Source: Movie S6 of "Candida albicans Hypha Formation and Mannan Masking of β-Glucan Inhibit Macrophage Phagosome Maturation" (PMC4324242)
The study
The authors film mouse macrophages taking up the fungus Candida albicans, and test how fungal viability, shape (yeast or hypha) and cell wall composition affect what happens to the phagosome after engulfment.

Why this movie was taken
It is the wild-type case in a set filming macrophage actin; companion movies show an O-mannan-deficient mutant and a yeast-locked mutant. RAW264.7 macrophages were transfected with LifeAct, an actin-binding peptide fused to GFP (green, reports polymerized macrophage actin), and incubated with live C. albicans of the control strain CAI4 for 2 h before filming. The fungus carries no stated fluorescent label here and is seen only in transmitted light; untransfected macrophages would not be green. Layout, judged from the frames: green channel top left, DIC top right, merge of the two bottom left, bottom right empty. For this set, 55 z slices were taken every 50 s; the green image is probably a projection of the stack and the DIC a single slice, as in the matching figure. The movie covers about 42 min; no clock or scale bar is visible in the frames supplied.

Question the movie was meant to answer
Where is polymerized actin found in macrophages interacting with live hyphae, and does its distribution change over time?

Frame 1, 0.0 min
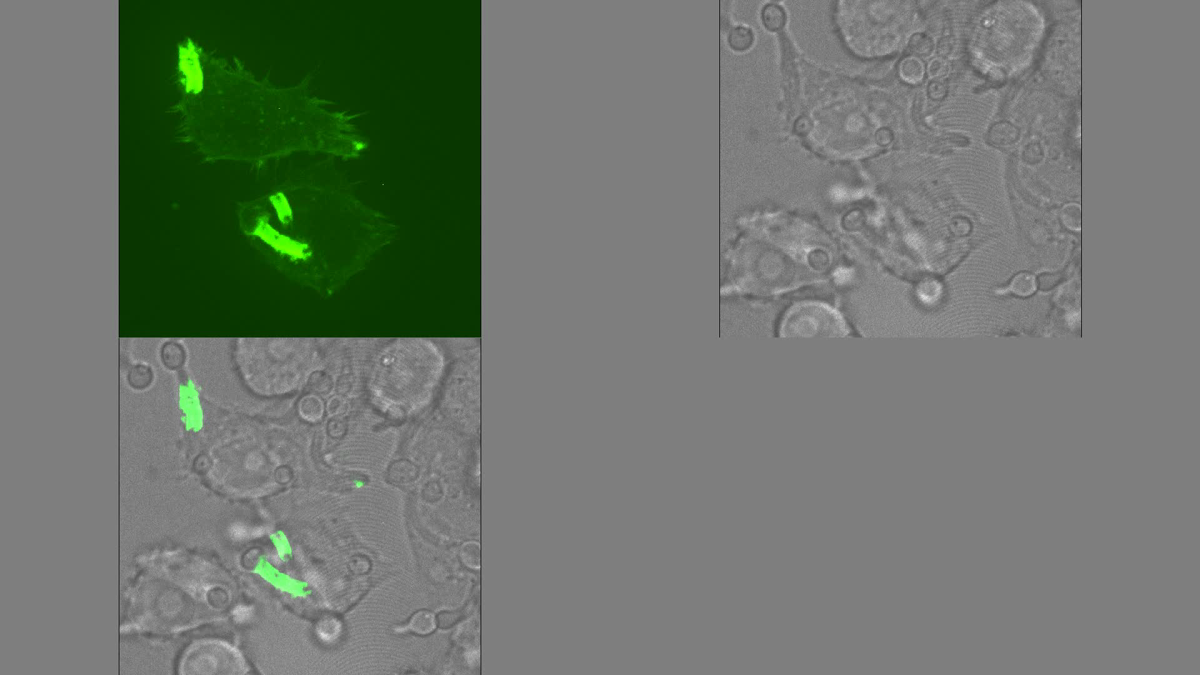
RAW264.7 macrophages are meeting live *Candida albicans*, which grows from round yeast into filamentous hyphae. Normally, receptors such as Dectin-1 bind the fungal wall and trigger actin polymerization, which pushes membrane around the particle; the actin then disassembles as the phagosome seals. A hypha can be too long to enclose, and it keeps growing, so the movie asks where actin persists and whether it moves.

After two hours together, two LifeAct-expressing macrophages already concentrate polymerized actin in thick, sharply bounded sleeves along hyphae, far brighter than their thin cortex and spiky edge protrusions. The upper macrophage holds one sleeve around a hypha whose mother yeast still lies beyond the cell, so this fungus is probably only partly engulfed, with actin gripping the shaft at the entry site. The lower macrophage has two sleeves, the longer beginning beside a yeast at its margin; the projection cannot show whether these hyphae are fully inside. A small actin focus on the upper cell's opposite edge lies near another hyphal tip, possibly a new contact. Other yeast within the outlines of both cells lack bright shells, consistent with completed phagosomes that have shed actin. Neighbouring macrophages are presumably untransfected, so their actin is invisible.

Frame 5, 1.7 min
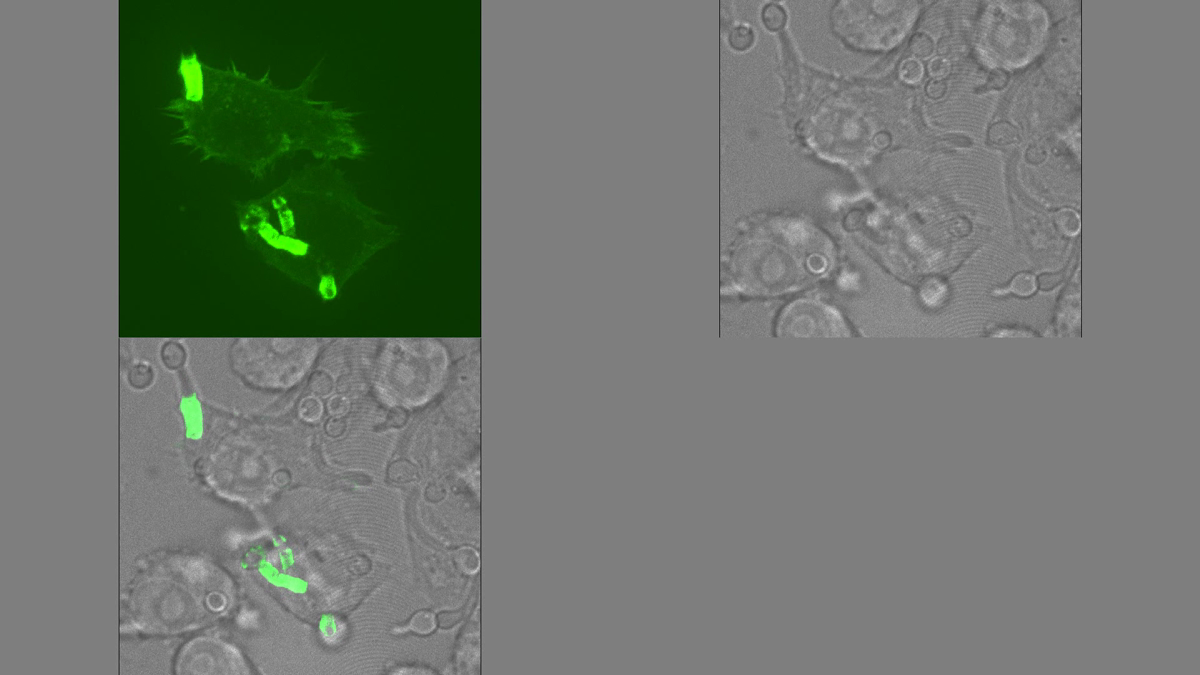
The lower macrophage opens a new front of actin assembly while remodelling an older one. At its lower corner, where there was only a faint actin speck, LifeAct forms a ring by 0.8 min and a brighter, thicker cup by 1.7 min. The cup overlaps a refractile body, probably a yeast lying out of the DIC focal plane. It could be a phagocytic cup on that body, with receptor signalling driving local polymerization within a minute or so, or actin around the end of a hypha beneath it; the projection cannot separate the two. Patchy actin also appears around the yeast beside the long sleeve, so the macrophage is assembling actin on the yeast as well as along the hypha. Meanwhile the short sleeve breaks into dimmer segments, as expected if its filaments are disassembling while neighbouring actin persists.

The upper macrophage keeps its sleeve, but the sleeve sits slightly farther from the mother yeast, exposing more bare shaft, so its membrane has not advanced over the yeast. Its opposite-edge focus fades, so that possible contact has not developed into a cup.

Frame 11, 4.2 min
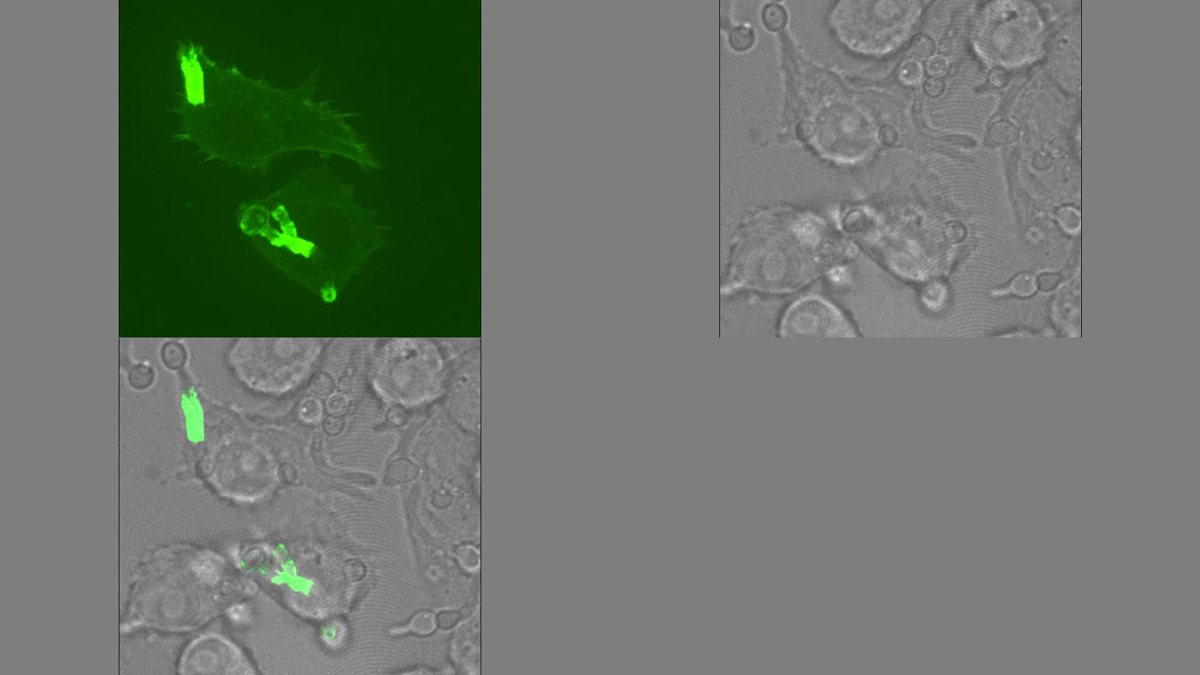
The lower macrophage redistributes actin along what may be one continuous hypha. Faint parallel LifeAct tracks at 3.4 min join the long sleeve to its lower corner, which favours actin around another part of the same hypha over a cup on a separate particle. By 4.2 min the long sleeve has frayed and narrowed toward the yeast but stays dense at its inner end, while a thin shell rings the yeast and the corner cup has shrunk to a small ring. This suggests uneven filament turnover, with assembly at some sites and disassembly at others. Both the shell and the cup nearly vanish at 3.4 min and then return. The sleeves keep their brightness and the tracks still reach the corner in that stack, so rapid cycling is the likelier reading, though a missed plane cannot be ruled out.

The upper macrophage extends a ragged actin fringe from its sleeve toward the mother yeast, regaining some shaft. Its membrane is probably pushing outward there again, though the yeast remains uncovered.

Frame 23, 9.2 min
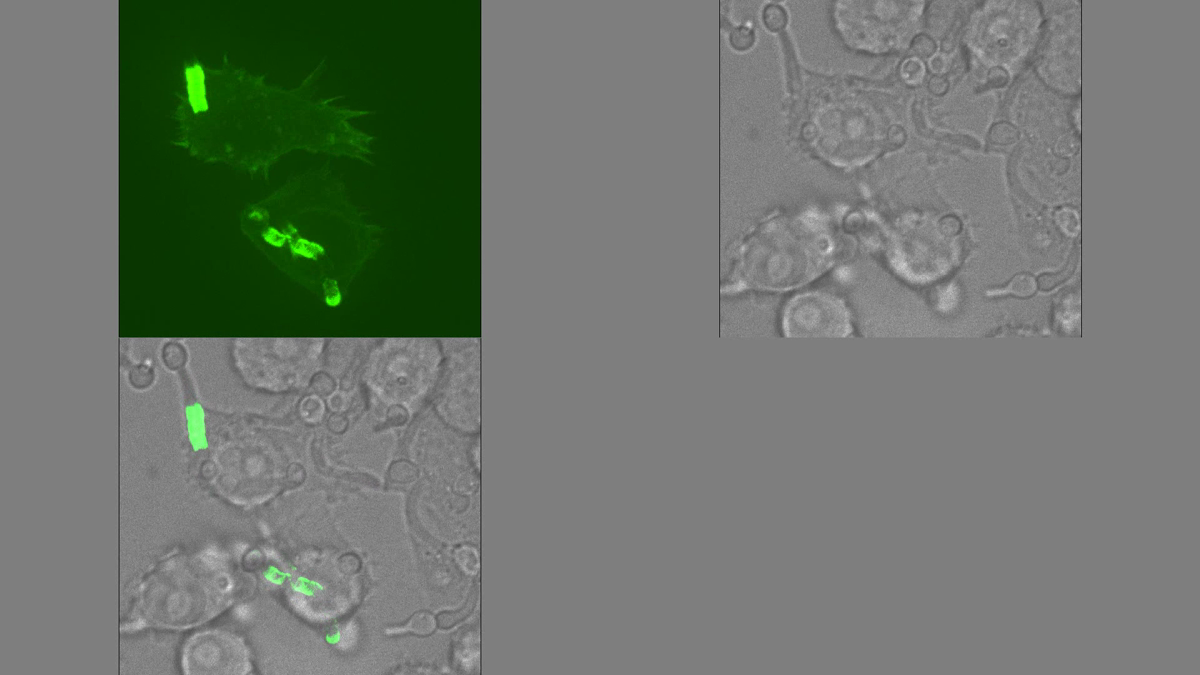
The lower macrophage assembles actin along the gap between its long sleeve and corner cup, then clears it from the middle. From 5.9 to 8.4 min LifeAct outlines a continuous curved tube, strengthening the view that the corner is part of the same hypha. By 9.2 min the linking stretch has faded and the sleeve has split into two dim-centred segments, while a bright crescent caps the outer end, probably the hyphal tip. The refractile yeast now lies beside the crescent rather than within it, so the corner actin belongs more likely to the hypha. Actin therefore comes and goes along one fungus within minutes, perhaps as receptor contact or membrane tension varies. The cell body meanwhile rounds up in DIC, leaving the hypha in a thin skirt of cytoplasm; the marginal yeast keeps only patches of its shell.

The upper macrophage has lost its outward fringe, leaving a compact collar whose outer edge sits farther from the stationary mother yeast. The inferred push did not last: the collar has shifted inward along the shaft rather than drawing the yeast in. Filaments probably keep turning over inside it.

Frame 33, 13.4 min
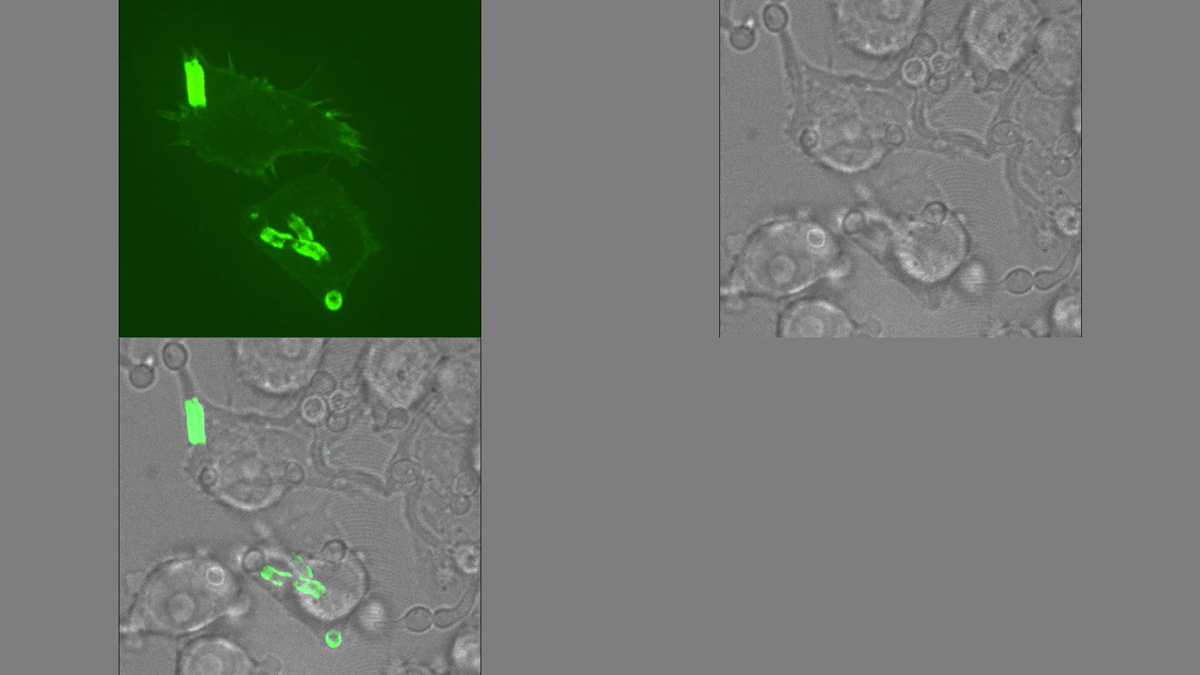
The lower macrophage rebuilds actin at some contacts while dismantling it at others. At the outer end of its long hypha, the crescent spreads into a closed ring by 10.9 min and the last faint link to the cell body disappears, confining actin to a cap around the presumed hyphal end. The refractile yeast moves off along the rounded cell's flank and clears the ring by about 11.8 min without a bright LifeAct shell. A short pointed corner containing a tube emerges in DIC where it lay, so the actin that stays behind marks the hypha, and the yeast is probably attached outside. From 11.8 to 13.4 min a stub beside the long sleeve lengthens into a third walled segment, probably the faded short sleeve reassembling on a second hypha. A thin actin shell outlines the marginal yeast at 11.3 min, then collapses to a spot.

The upper macrophage's collar keeps its length and brightness but shifts slightly back toward the stationary mother yeast, with a brief fringe ahead of it. The earlier inward shift was therefore not lasting: the collar moves back and forth along the shaft, perhaps as protrusion and contractile pull alternate.

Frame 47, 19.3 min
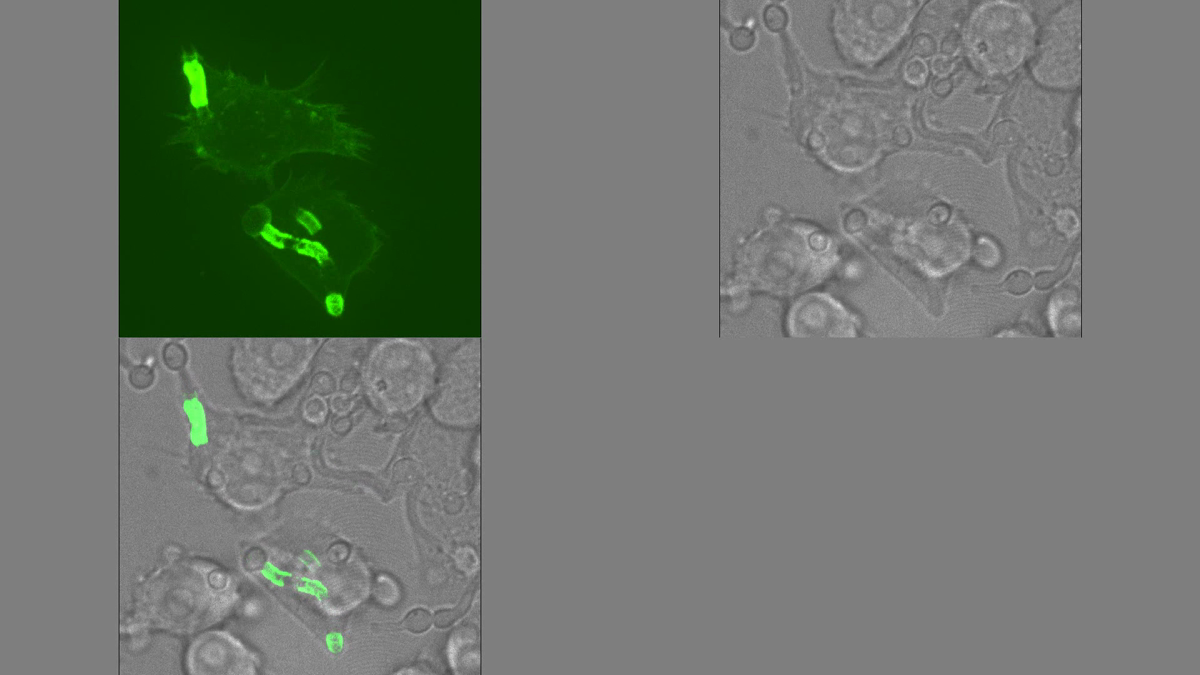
The lower macrophage keeps actin steady at fixed stations along the hypha and renews it only in bursts elsewhere. A thin LifeAct shell surrounds the marginal yeast at 15.5 to 16.4 min, collapses to a spot by 17.2 min and returns faintly at 19.3 min. Membrane probably already surrounds this yeast and actin repeatedly flashes on it; phagosomes holding cryptococci show comparable flashes of one to two minutes (PMC2920849). A faint walled tube rejoins the sleeve to the corner from about 15 min, is complete at 17.6 min and has largely faded by 19.3 min, while the two sleeve segments persist. The corner ring lengthens into a short capped barrel and creeps outward within a corner where DIC shows a tube, so it probably caps a hypha that is still growing. The third segment is now shorter and stands apart. The displaced yeast comes into DIC focus on the cell's flank, still without an actin shell.

In the upper macrophage, the collar's inner end extends down the shaft until 15.5 min, then is shed by 16.4 min, cutting the collar's length by more than a third. Its outer edge barely moves and the mother yeast remains outside, suggesting stalled uptake despite continuing actin turnover.

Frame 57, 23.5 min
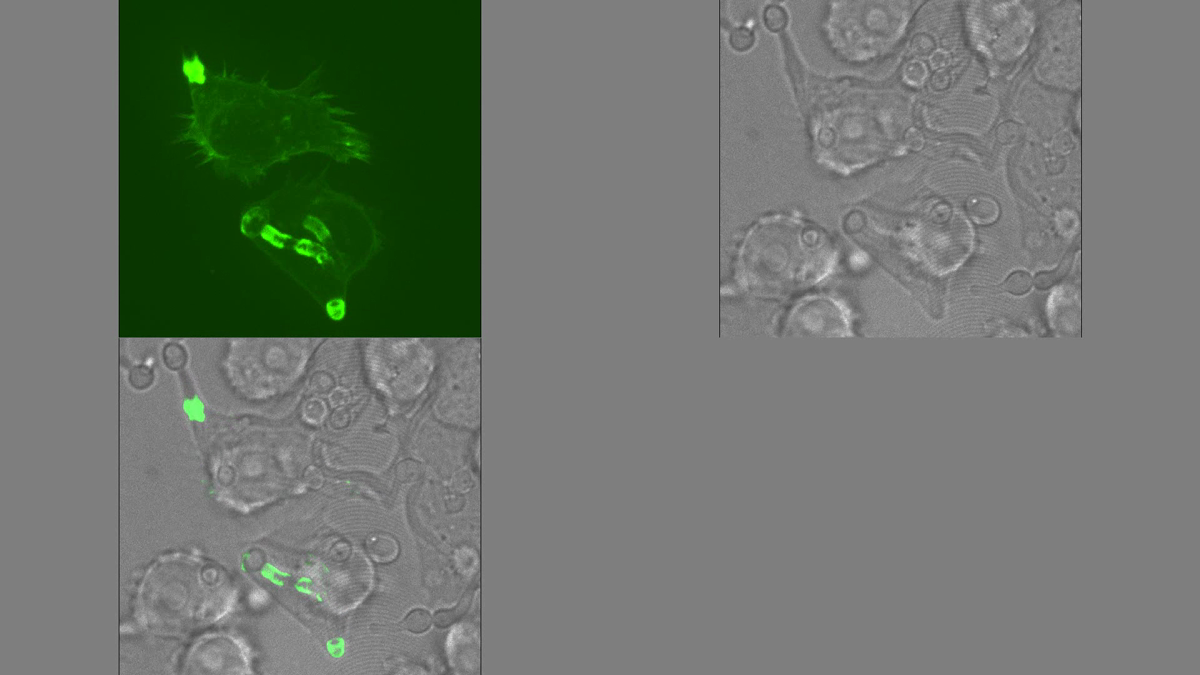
The upper macrophage abruptly dismantles most of a collar that had previously lost only its inner end, at about 16 min. LifeAct lengthens the collar slightly until 22.3 min. By 22.7 min it has broken into bands, and by 23.5 min only a compact knot remains at its outer end, nearest the uncovered mother yeast. The loss takes a minute or two, so severing and depolymerization probably outpace assembly along the inner shaft while actin persists at the rim. The mother yeast stays as sharp in DIC and the sleeves nearby stay bright, so this is real disassembly rather than lost focus. As the bands break up, LifeAct brightens in the cytoplasm beside them, a single rimmed bleb appears at the cell's opposite end, and the margin then becomes spikier. Whether membrane still surrounds the cleared shaft cannot be seen.

In contrast, the lower macrophage keeps its three sleeve segments almost in place while its corner cup creeps outward. Actin around its marginal yeast falls to spots and a faint outline, then returns as a bright patchy shell at 23.5 min, supporting repeated flashes on one contact.

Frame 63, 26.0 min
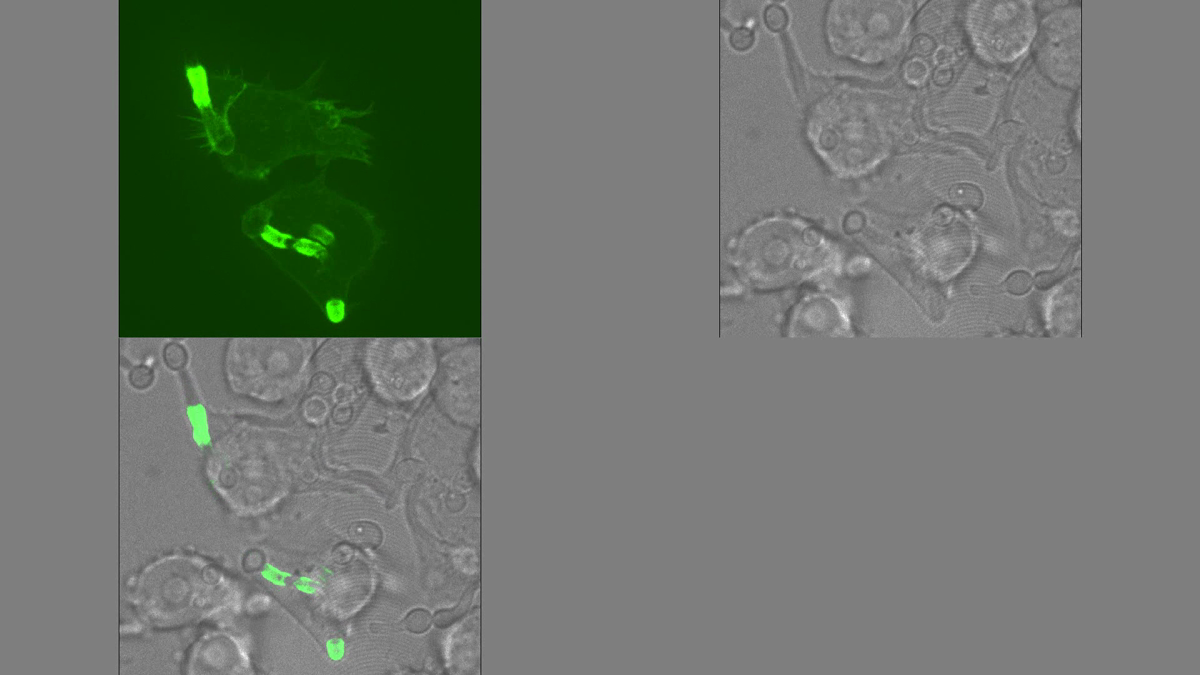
The upper macrophage rebuilds the collar it had just dismantled, extending it from the surviving outer knot down the shaft into the cell. The knot lengthens steadily, by roughly a third of a yeast's width each minute, into a dense sleeve by 26.0 min. In that one stack a much thinner LifeAct outline continues from the sleeve into the cell body and closes around a round, yeast-sized body that DIC has shown at this edge of the cell from the start. A second limb of the outline diverges from the shaft toward the cell margin, so it is more than a tube around one hypha. It is probably a brief actin flash on the membrane around that body, perhaps an enclosed yeast or a hyphal end seen end-on; whether its phagosome joins the collared hypha is unclear. The collar, by contrast, regrows over minutes, suggesting sustained assembly at the entry site. The outer edge does not advance and the mother yeast stays uncovered: renewed actin has not restarted uptake.

The lower macrophage again sheds actin from its marginal yeast, leaving one spot and then only a faint outline. Its two long-hypha segments persist, though the inner one shortens, while the corner cup becomes denser, so each contact follows its own timing.

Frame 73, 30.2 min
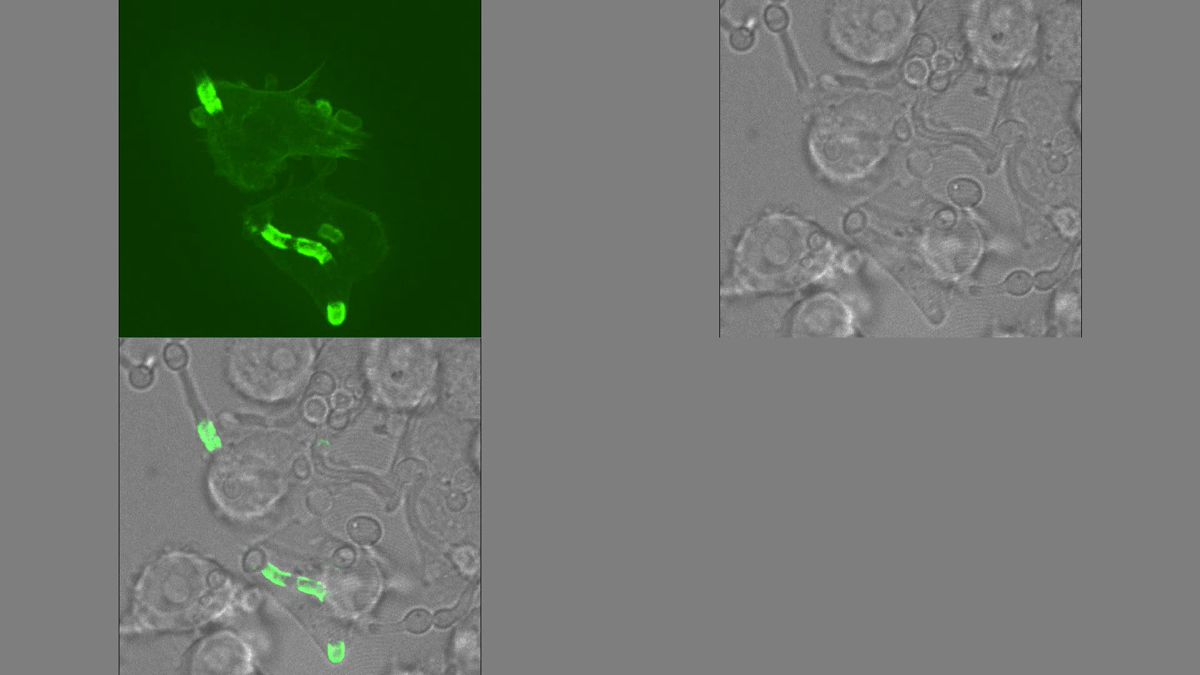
The upper macrophage loses its grip on the hypha from the outside while it rounds up and blebs. Its thin inner outline has faded to a faint tail by 26.9 min, supporting a brief actin flash. In DIC the cell body draws into a smooth dome away from the collar and carries the enclosed round body inward, leaving a thin sheet of cytoplasm around the shaft. The rebuilt collar stays dense until about 28 min, then its outer end tapers, and by 30.2 min it is a shorter, pinched, two-lobed band farther from the stationary mother yeast. The earlier clearing spared the outer rim, whereas now the rim itself retreats, perhaps because assembly fails there or contraction pulls it inward.

Isolated rimmed blebs had appeared at this cell's far end since 22.7 min; from about 27.7 min several form at once along the margin, some matching clear bulges in DIC. Pressure probably pushes membrane off the cortex before actin reassembles beneath it; raised contractility, which would also explain the rounding, or stress could cause this.

The lower macrophage keeps its long-hypha segments and corner cup, while its third segment dims and its marginal yeast retains only spots.

